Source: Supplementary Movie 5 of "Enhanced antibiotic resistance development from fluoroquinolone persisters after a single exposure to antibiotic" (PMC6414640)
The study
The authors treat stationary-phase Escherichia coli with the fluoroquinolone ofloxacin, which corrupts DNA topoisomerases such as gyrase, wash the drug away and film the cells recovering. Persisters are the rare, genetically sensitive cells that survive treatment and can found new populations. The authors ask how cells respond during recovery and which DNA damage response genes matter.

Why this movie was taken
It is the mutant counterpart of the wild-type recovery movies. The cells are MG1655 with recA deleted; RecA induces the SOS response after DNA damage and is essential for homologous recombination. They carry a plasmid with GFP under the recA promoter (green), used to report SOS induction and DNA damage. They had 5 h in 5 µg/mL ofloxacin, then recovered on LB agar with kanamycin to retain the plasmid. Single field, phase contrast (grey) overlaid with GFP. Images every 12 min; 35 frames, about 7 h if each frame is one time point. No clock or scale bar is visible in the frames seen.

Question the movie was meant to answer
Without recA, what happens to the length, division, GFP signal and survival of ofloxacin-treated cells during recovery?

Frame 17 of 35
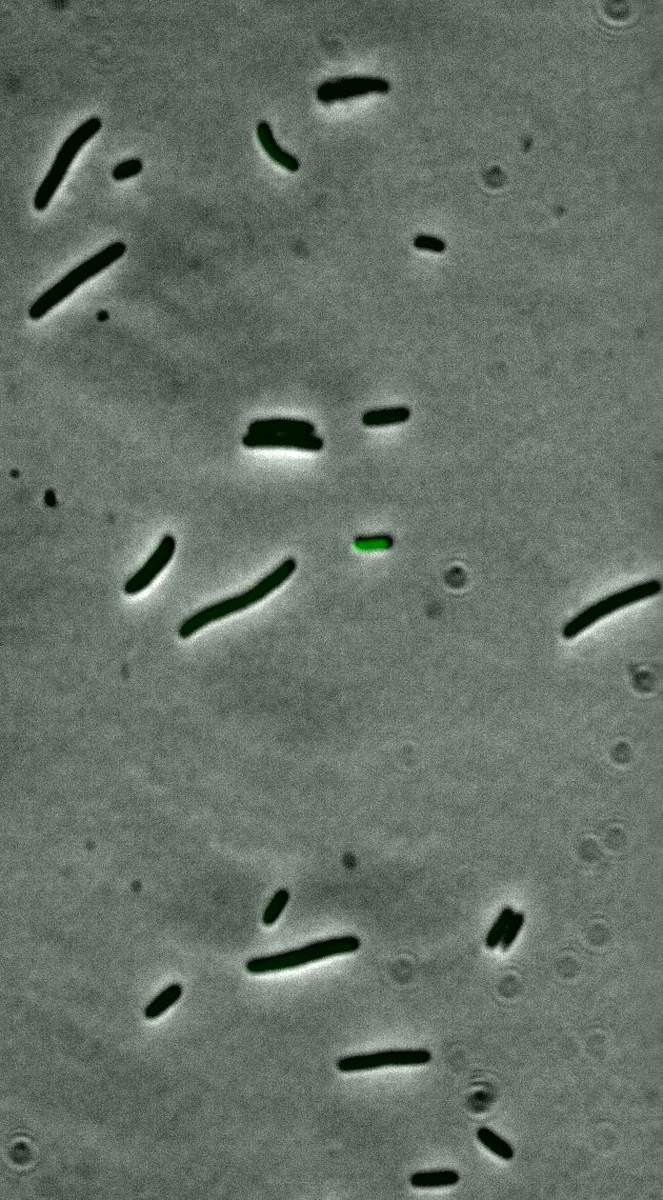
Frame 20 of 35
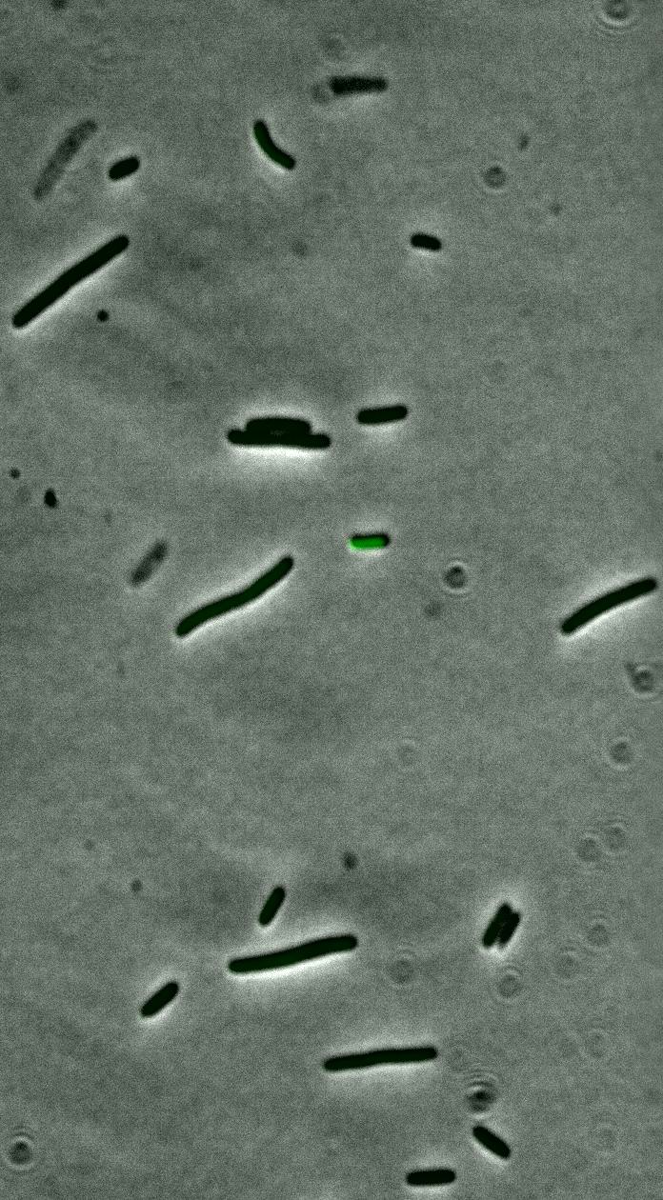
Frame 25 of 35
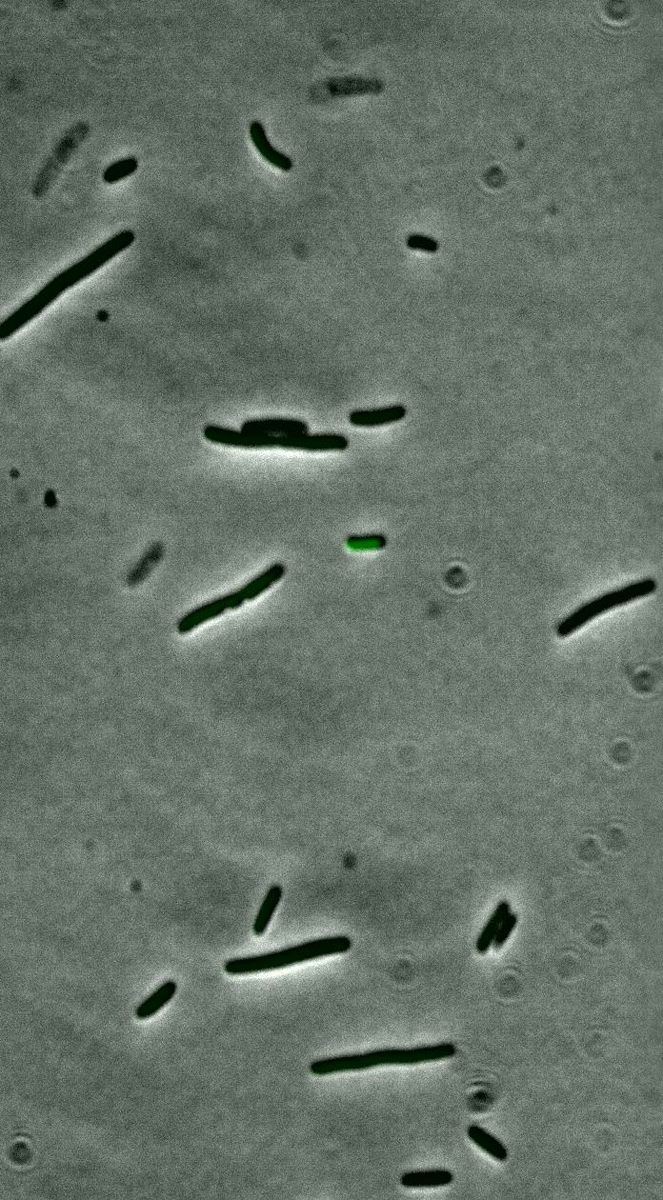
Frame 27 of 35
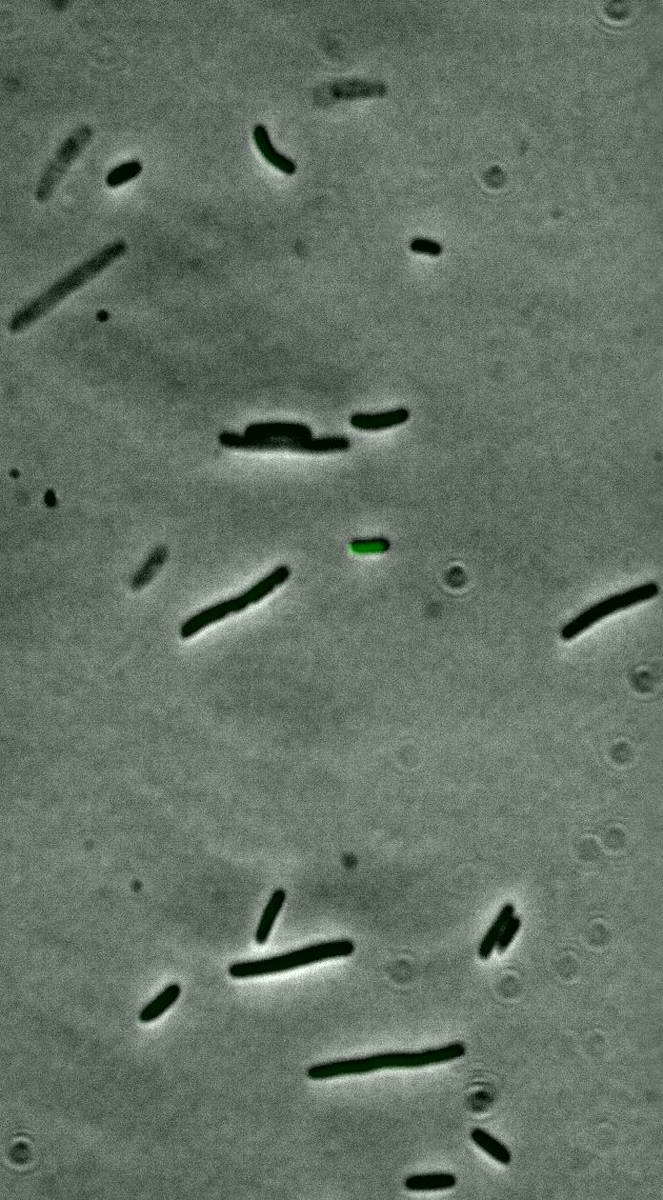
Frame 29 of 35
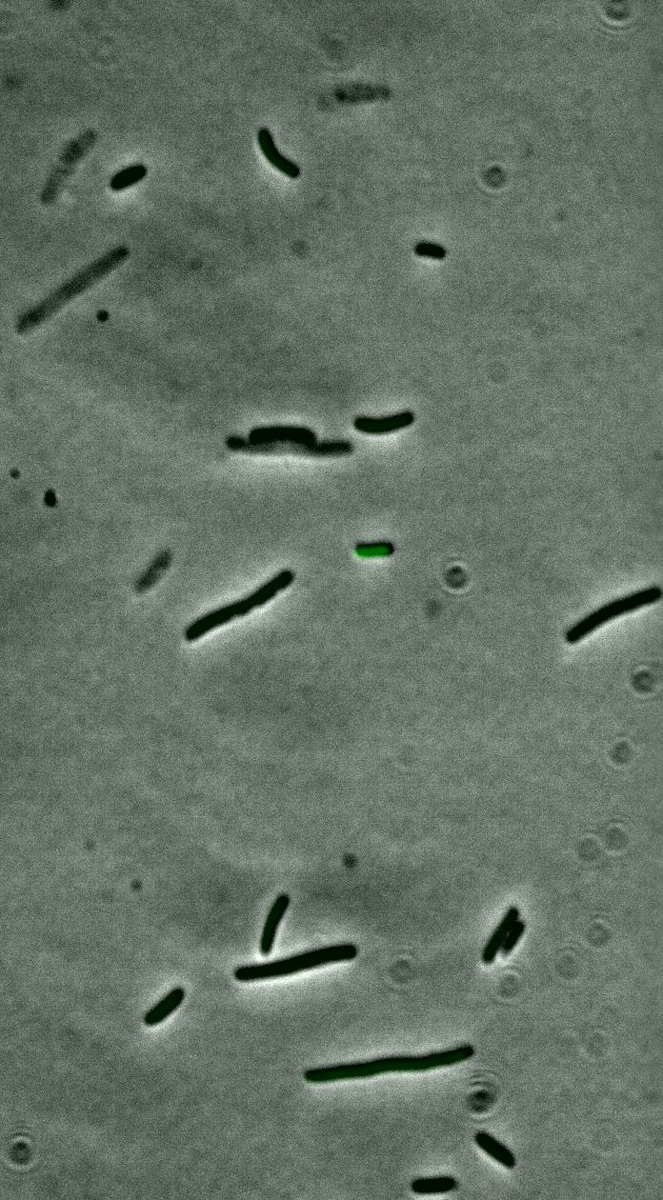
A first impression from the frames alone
Damaged filament contracts abruptly, then re-swells while losing GFP. Seen: the cell shortens by about 12% between frames 22 and 23, regains most of that length in the next 12 min, loses about half its GFP as it does so, and stays phase-dark without further growth. Established: turgor loss can shorten a rod by roughly this much, whereas wall growth cannot be reversed in minutes. Inference: the envelope may have opened and partly resealed, or ion gradients collapsed and re-equilibrated before protein leaked. A reversible step would place a possible point of rescue before death.

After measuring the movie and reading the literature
Dying antibiotic-damaged cell shrinks, partly re-expands, leaks
After a DNA-damaging antibiotic, one repair-deficient bacterium abruptly shortened while keeping its green protein, regained most of its length within 12 minutes and then lost that protein over about an hour, which looks more like a known form of dying than a rescue.

What cannot be tested comes first: these movies contain no permeability or voltage dye and sample every 12 min, so the cause is inferred. The untreated control movie was scanned by script only.

Stationary-phase bacteria lacking RecA were exposed to ofloxacin, washed and filmed. One filament is 135.1 px long at frame 22, 117.2 at 23 and 128.4 at 24: a 13% contraction and recovery to 95%, at every outline threshold. Both poles move in, then out, the right only partly. Sharpness is flat and non-growing neighbours stay within 1 px. The right pole carries a soft grey cap at frame 23; the left does not clearly do so. Growth had nearly stopped beforehand.

GFP brightens at the contraction (23.7 to 29.4), drops to 20.2 by frame 24, then declines to background with a time constant near 60 min. Protein was therefore kept while the cell shrank and lost afterwards. Apparent total GFP rises 21% at contraction, so the fractions are rough.

Of about ten collapsing cells in the field, three contract with a GFP rise. Clear re-lengthening follows in two, one of which touches the image edge; in the third the net gain is 1-2 px. Others empty in one interval. In wild-type Movie 2, two cells contract 5-6% with a GFP rise and later GFP loss but do not re-lengthen, which speaks against leakage always allowing re-expansion. The contraction half is not confined to recA cells; the full sequence was found in none of the other four movies opened.

The simplest account is loss of turgor: small solutes leave, water follows, and the cytoplasm condenses. When larger molecules cross too, the osmotic imbalance falls and the envelope can relax towards its unstressed length. Resealing is not needed, and continued leakage with no regrowth argues against it in this cell. One wild-type cell does shorten and recover with GFP kept, then shortens again, so a reversible contraction is not excluded elsewhere.

The source paper reports loss of fluorescence and contents at growth arrest; its length plots are too coarse to show the dip. A 2021 paper already shows fluoroquinolone-induced condensation with shortening, brighter fluorescence, no recovery after washout and later lysis. What is left is partial re-lengthening in two cells: a minor extension that needs seconds-scale imaging with dyes.

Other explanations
1. Transient opening, resealing and real turgor recovery (the first reader's reversible step), ~15%. For: prompt recovery of length; a wild-type cell in Movie 2 (x75 y74) goes 122 -> 114 -> 123 -> 126 px with GFP kept, 1 cell; it contracts again at frame 33 (124 -> 115) and returns only to 121 by frame 38. Against, in the target: GFP loss continues (tau ~60 min), no regrowth, length only declines. Not tested: permeability.
2. Ion-gradient collapse without a hole, then leakage, ~10%. Not separable here from the preferred account except by dyes.
3. Focus, tilt or stitching artefact, ~3%. Against: unchanged neighbours, flat sharpness, opposite pole motion, persistent GFP change.
4. Kanamycin in the pad acting on a cell with failing resistance, ~2%. PMC8055701 reports length oscillations under kanamycin. Against: this cell still expressed the plasmid GFP. Not tested.
5. Bleaching as the cause of GFP loss: not the main cause. Over frames 23-35 the short cell above rises 19 -> 22 and another cell 16 -> 19; but the bent cell falls 20 -> 17 and the bright cell 83 -> 66, so some bleaching or leak is general. None approaches the target's loss to background.

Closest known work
PMC8055701 (opened; Wong et al. 2021) is the nearest. Same: E. coli MG1655 and a fluoroquinolone (ciprofloxacin), abrupt ~1 min condensation by turgor loss and membrane damage, length decrease, plasmolysis, brighter cytoplasmic fluorescence, solute outflow, filamentation ending at condensation, no recovery of condensed cells after washout, later lysis. Different: log-phase RecA+ cells treated in drug or after brief exposure; the passages read do not describe partial re-lengthening with GFP loss for ciprofloxacin (they do report length oscillations for kanamycin). Left as new: that partial re-lengthening, clear in 2 recA cells here, one edge-limited.
PMC6338858 (opened): gradual shrinkage with LL-37, then membrane permeabilisation; a peptide, gradual, no re-swelling in the passages read.
PMC6414640 (source, opened): loss of contents at death only.
PMC10896071 (abstract opening only): levofloxacin-treated stationary P. aeruginosa, varied death shapes including explosive lysis.

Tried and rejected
Focus, drift and repeated frames. A field-wide osmotic pulse: neighbours do not change and the three recA cells contract at different times (frames 20, 21, 23). A general recA death mode: other cells turn pale in one interval (upper-left cells at 20 and 27, left cell at 18, small upper cell at 31), the top cell deforms at 15 and fades from 19, and the centre pair shortens 149 -> 132 px while GFP falls 17 -> 11 with no rise. Contractions elsewhere that do not fit the sequence: lexA3 cells 56 -> 48 -> 49 px and 93 -> 80 -> 83 px; Movie 1 cell 57 -> 54 px with GFP falling; Movie 2 cell 53 -> 49 px with GFP 11.8 -> 0.5, no rise. A check was cut off before the pole profiles, which were rerun in a check. A check linked few lexA3 cells, redone in a check. My first draft overstated two points, corrected here: the centre-left re-lengthening, and neighbours 'keeping' GFP (the bent cell falls slowly).

